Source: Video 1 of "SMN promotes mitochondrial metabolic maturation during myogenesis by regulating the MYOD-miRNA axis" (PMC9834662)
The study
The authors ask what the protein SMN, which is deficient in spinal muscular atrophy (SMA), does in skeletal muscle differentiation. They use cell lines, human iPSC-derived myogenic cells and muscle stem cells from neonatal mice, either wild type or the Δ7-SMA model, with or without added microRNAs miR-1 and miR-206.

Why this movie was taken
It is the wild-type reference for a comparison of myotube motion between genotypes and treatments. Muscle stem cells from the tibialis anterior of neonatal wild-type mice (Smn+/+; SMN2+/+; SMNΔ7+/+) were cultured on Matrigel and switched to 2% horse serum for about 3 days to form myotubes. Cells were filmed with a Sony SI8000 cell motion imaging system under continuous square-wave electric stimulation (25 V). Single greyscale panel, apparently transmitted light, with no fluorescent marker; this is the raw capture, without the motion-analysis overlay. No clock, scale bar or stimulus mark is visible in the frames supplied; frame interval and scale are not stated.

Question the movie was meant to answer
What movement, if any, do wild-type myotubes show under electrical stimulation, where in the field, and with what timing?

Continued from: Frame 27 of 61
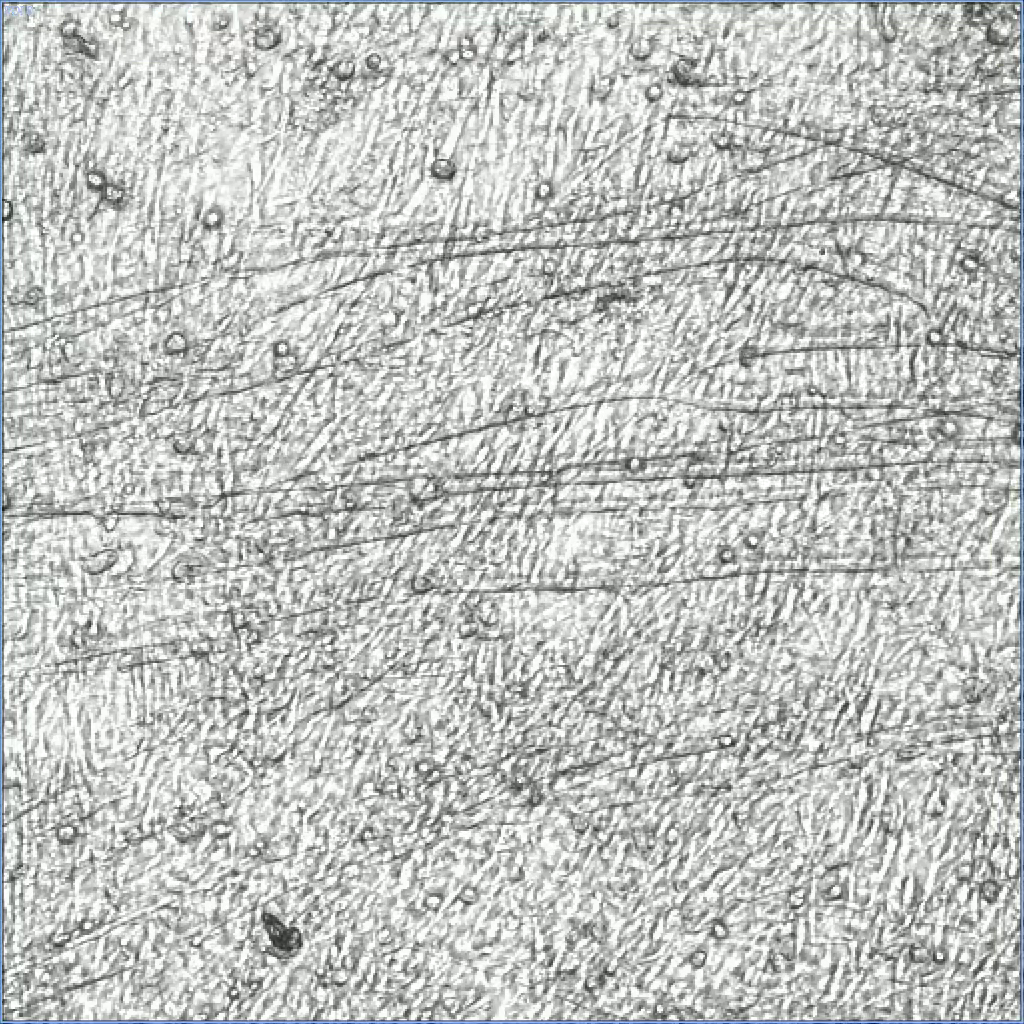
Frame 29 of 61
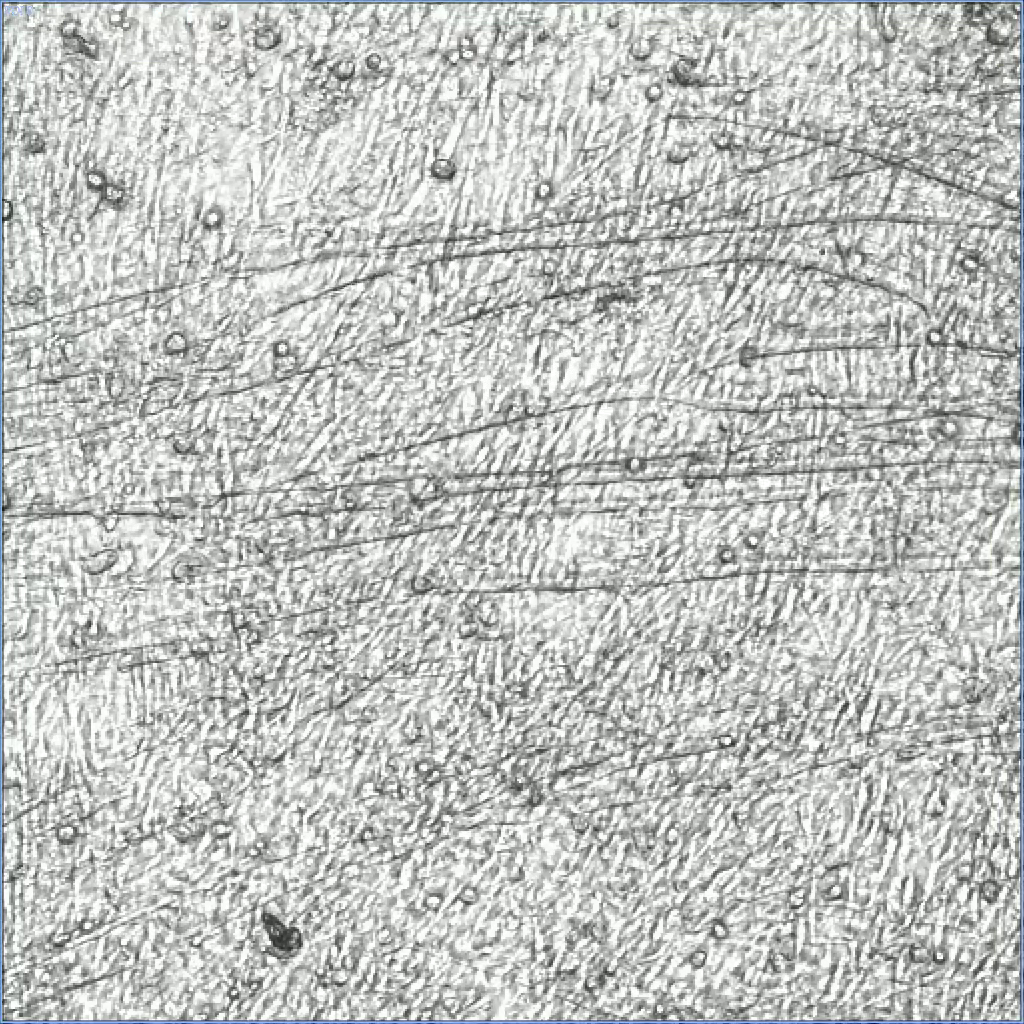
The second contraction reaches its peak. The upper pair flattens a little further, to about the same shift as in the first contraction, and the arched and short myotubes also reach nearly their earlier displacement. The myotubes therefore recovered their force fully in the interval, without visible fatigue or potentiation.

The bundle end with the largest inward pull again starts to ease outward while the upper pair is still gaining, as it did the first time. The repeat makes this a property of the tissue rather than chance: that end probably relaxes sooner, or is drawn back as myotubes elsewhere come under full tension. The surrounding layer moves with the myotubes, so much of the moving area is probably passive drag rather than contraction of mononucleate cells.

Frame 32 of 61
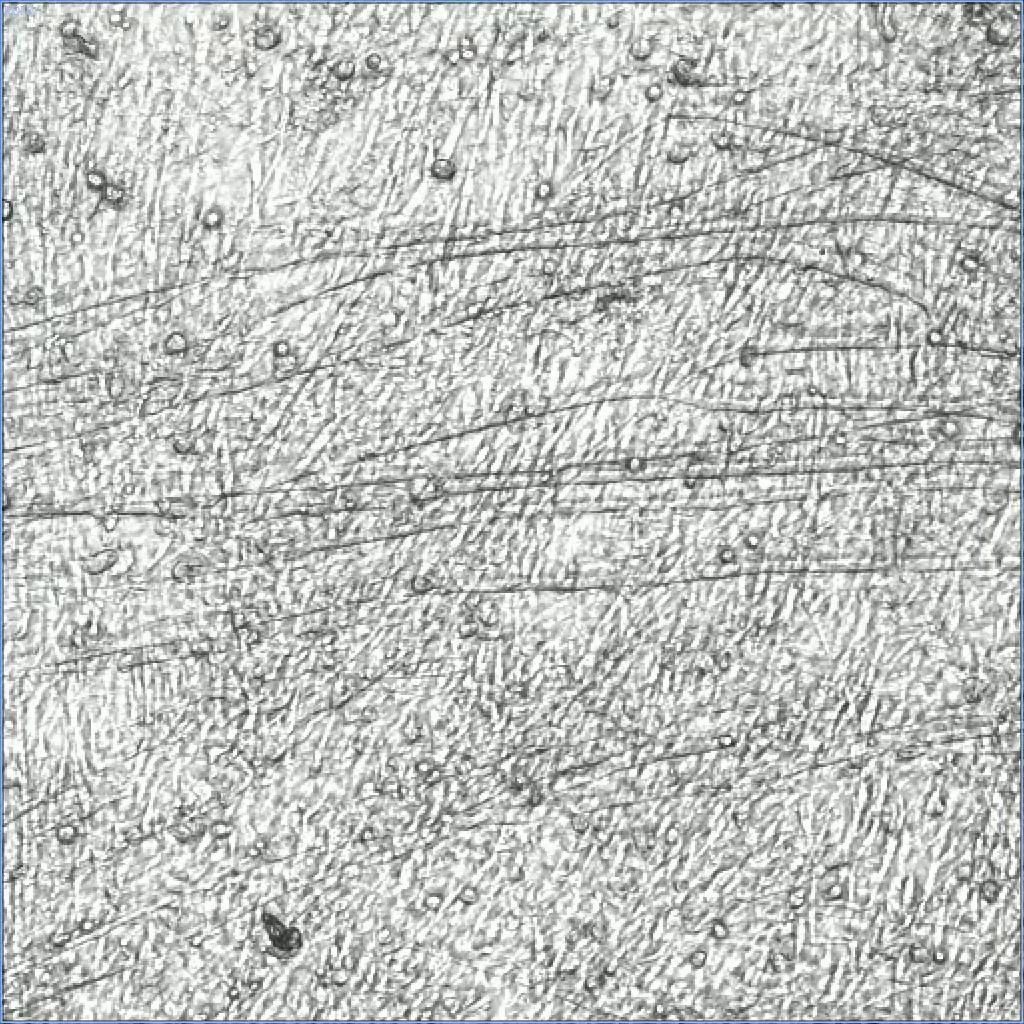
The myotubes start to relax from the second contraction, in a staggered order. The arched myotube and the short one below the upper pair lose about half or more of their shift over these three steps, and the round cell where the arched myotube tapers off begins to move back. The upper pair still keeps most of its flattening, and the far end of the bundle stays drawn in.

The same cells led the return last time. Neighbouring myotubes that start together but relax at different speeds probably differ in calcium reuptake, myosin type, or how stiffly the Matrigel and adjacent cells pull them back. A shared pulse would set the common start, but each cell's own machinery would set its return. Force itself is not measured, so a longer hold need not mean a stronger contraction.

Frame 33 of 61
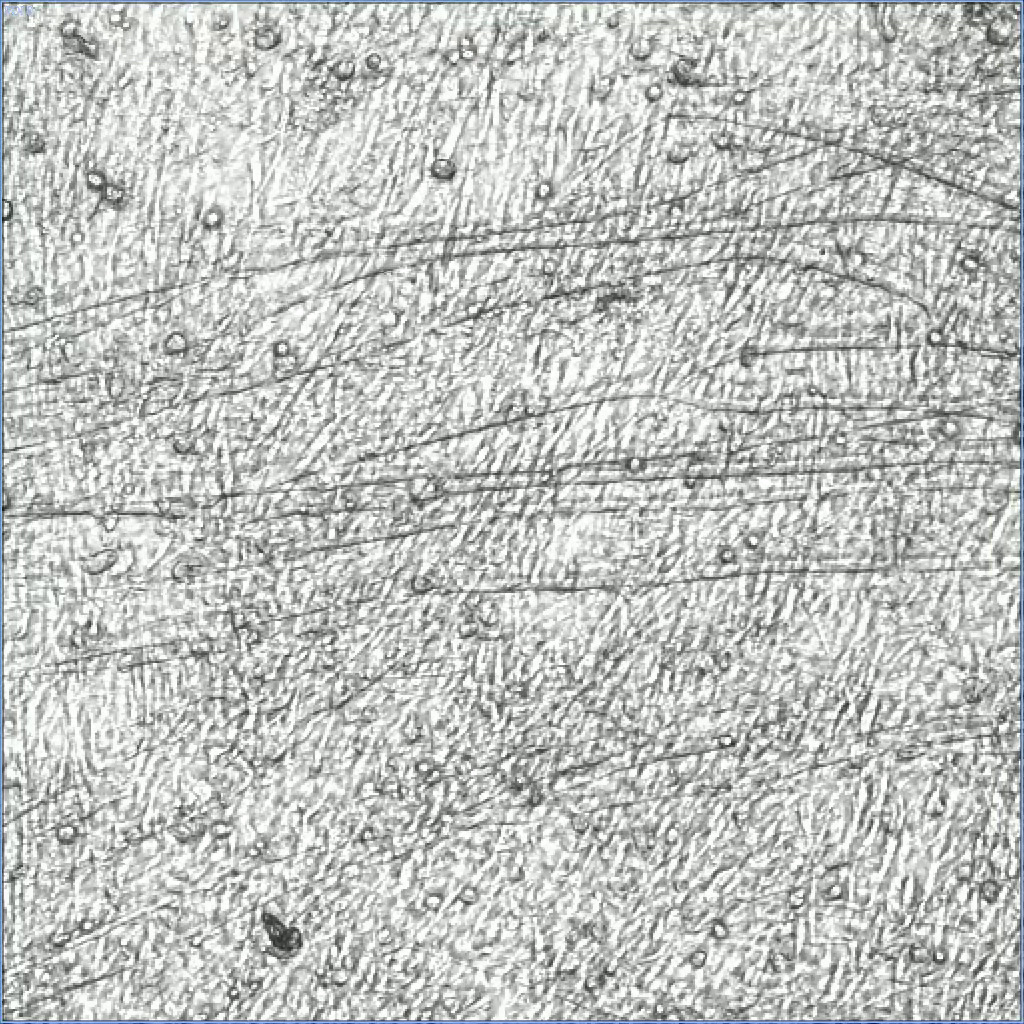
The upper pair now relaxes too. In one step it regains a large part of its bow, catching up with the arched and short myotubes, which are already close to their resting course. Both bundle ends slide outward, the far end for the first time since it was drawn in.

The layer and round cells follow the myotubes back, which fits stored elastic strain returning the tissue once crossbridges let go. Skeletal myotubes have no means of actively pushing themselves longer, so this recovery probably reports falling calcium inside and stretched Matrigel and neighbours outside. The changed sharpness of the edges accompanies this real movement.

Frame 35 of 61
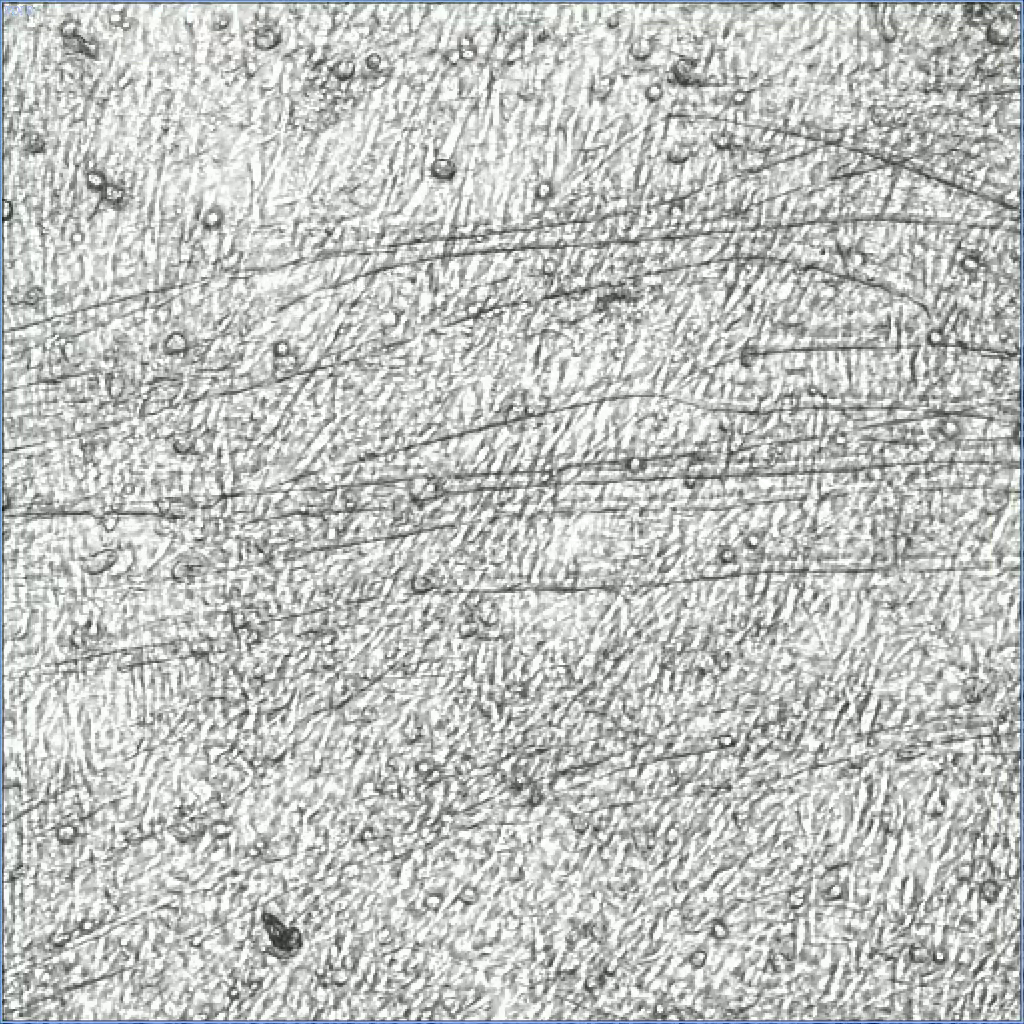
The myotubes complete their second relaxation. The upper pair is almost back to its full bow, the arched and short myotubes lie on their resting course, and the round cells at the densest bundle end have returned to their places. The opposite end of the bundle keeps a slight inward offset.

The return again takes about seven to eight steps from onset, close to the first contraction. Such a repeatable cycle points to a steady process of release and reuptake of calcium rather than damage or detachment, since torn or hypercontracted cells would not regain their length. A small offset of one end can be slow elastic recovery or compression that has not yet caught up.

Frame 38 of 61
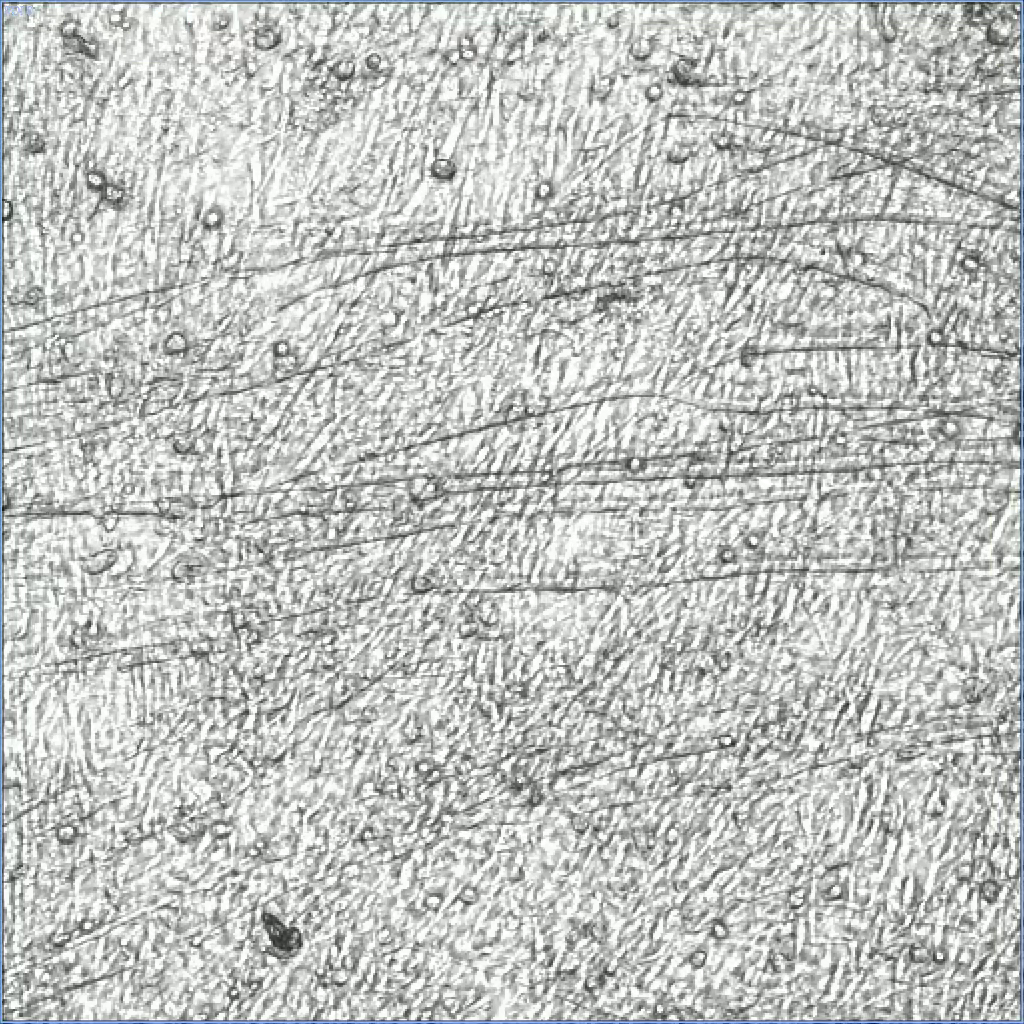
The myotubes rest between contractions. The round cells at the bundle ends, where the arched myotube tapers off and beside the short myotube hold still over these three steps, and the upper pair makes only the last tiny adjustment to its bow.

This pause after full recoil matches the one after the first contraction. The cells are probably back at low calcium with few crossbridges engaged, and the membrane has time to recover its excitability before any next pulse. Eleven steps have passed since the second onset, fewer than the sixteen between the first two, so quiet here is what a regular rhythm would give.

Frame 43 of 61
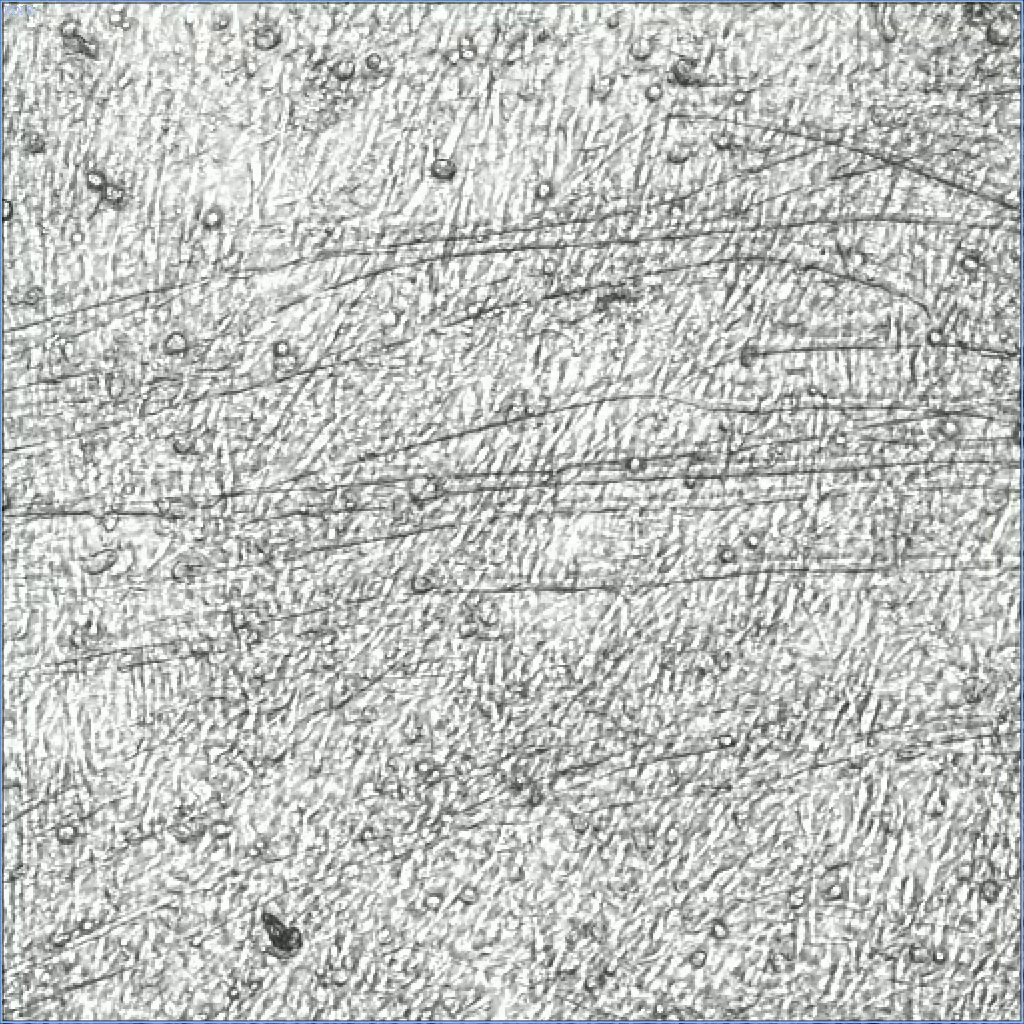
The myotubes rest for four steps and then begin a third contraction in the last one, sixteen steps after the second onset. The upper pair starts to flatten, by about a third of its full shift, the arched and short myotubes begin to straighten, and round cells at the densest bundle end edge inward.

Equal spacing of three onsets argues for a paced response rather than irregular spontaneous twitching. The first visible step is smaller than in the earlier contractions, probably because the frame caught the rise at an earlier moment, or because compression mixes neighbouring frames. It need not mean weaker activation. The separate myotubes again begin together, so excitation reaches them at nearly the same time.

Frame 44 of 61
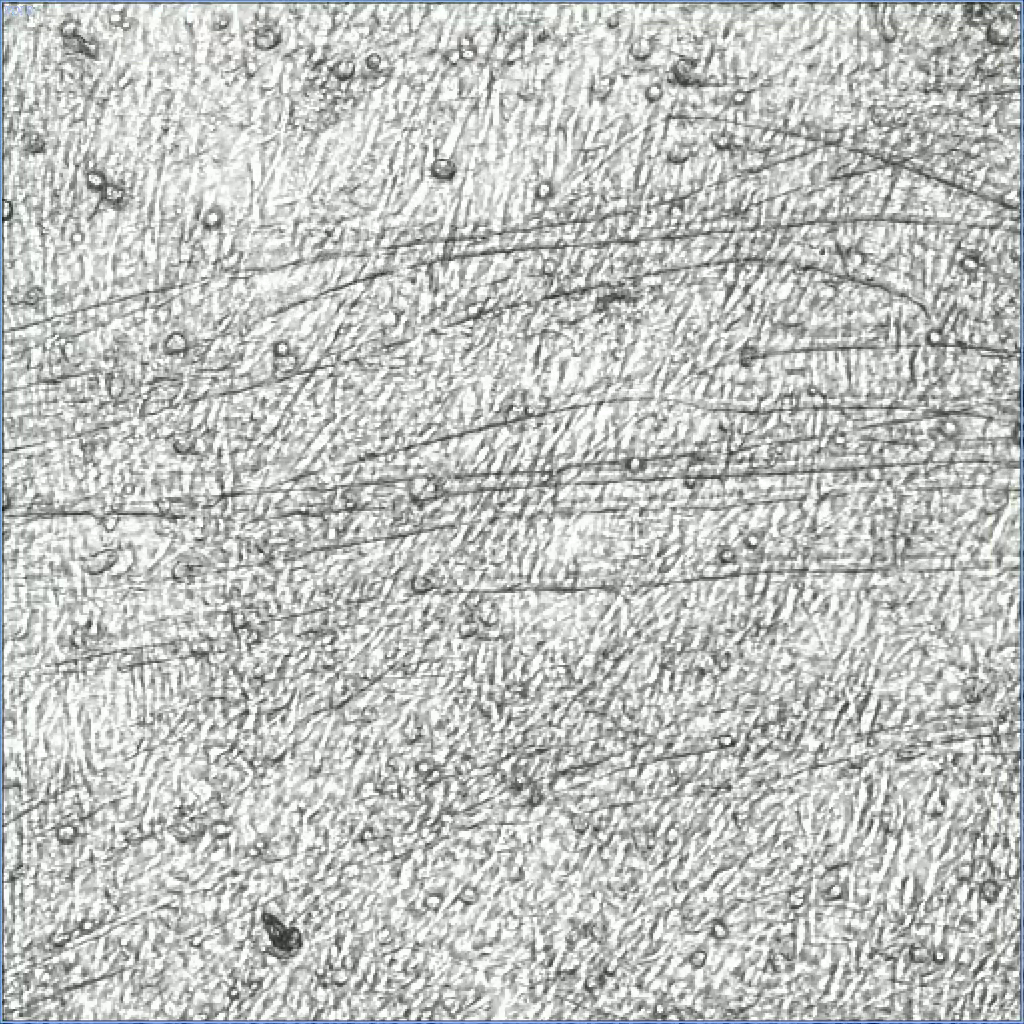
The third contraction develops to its full size in this step. The upper pair flattens as far as in the earlier two, the arched myotube straightens to the same degree, and the short myotube is pulled well toward the middle of the culture. The two ends of the bundle move toward each other. The crisper edge along the lower myotube of the pair goes with this sideways shift.

Movement again spreads over about a quarter to a third of the field and spares the layer in the lower culture. The repeated map shows that the same cells respond each time, so the active area is set by lasting features, probably which myotubes have mature excitation-contraction coupling and sarcomeres, and how they are attached.

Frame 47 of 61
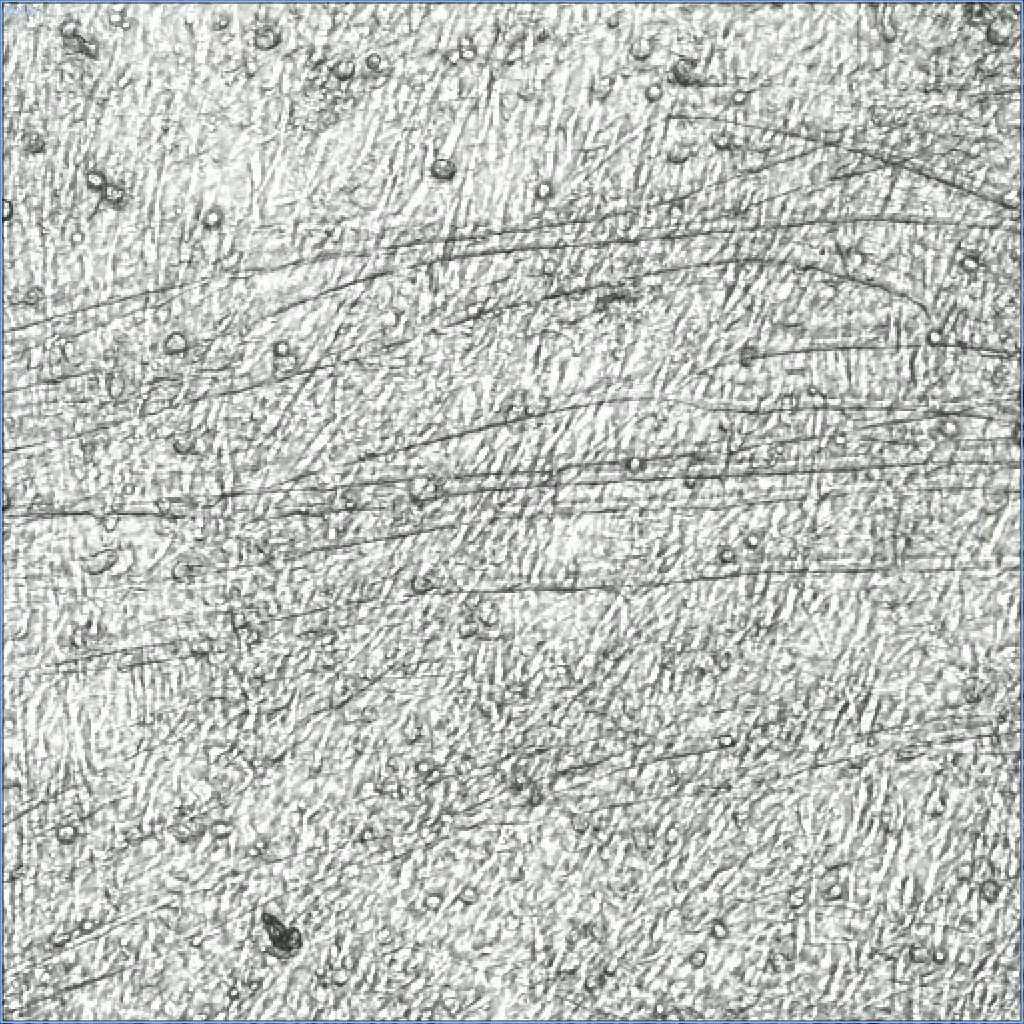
The myotubes hold their third contraction. The upper pair keeps its full flattening, the bundle's far end stays drawn in, and the arched myotube above the bundle stays straightened. The short myotube is pulled a little farther toward the middle of the culture before its inner stretch starts to ease. Round cells at the densest bundle end also ease slightly outward.

A plateau of several steps means crossbridge force and the elastic load of the Matrigel and layer are roughly in balance. Calcium probably stays raised, or myosin is slow to detach, through this period. Compression may make the hold look flatter than it is, since small movements are not always redrawn. The first easing at the bundle end and short myotube keeps the order seen in the earlier contractions.

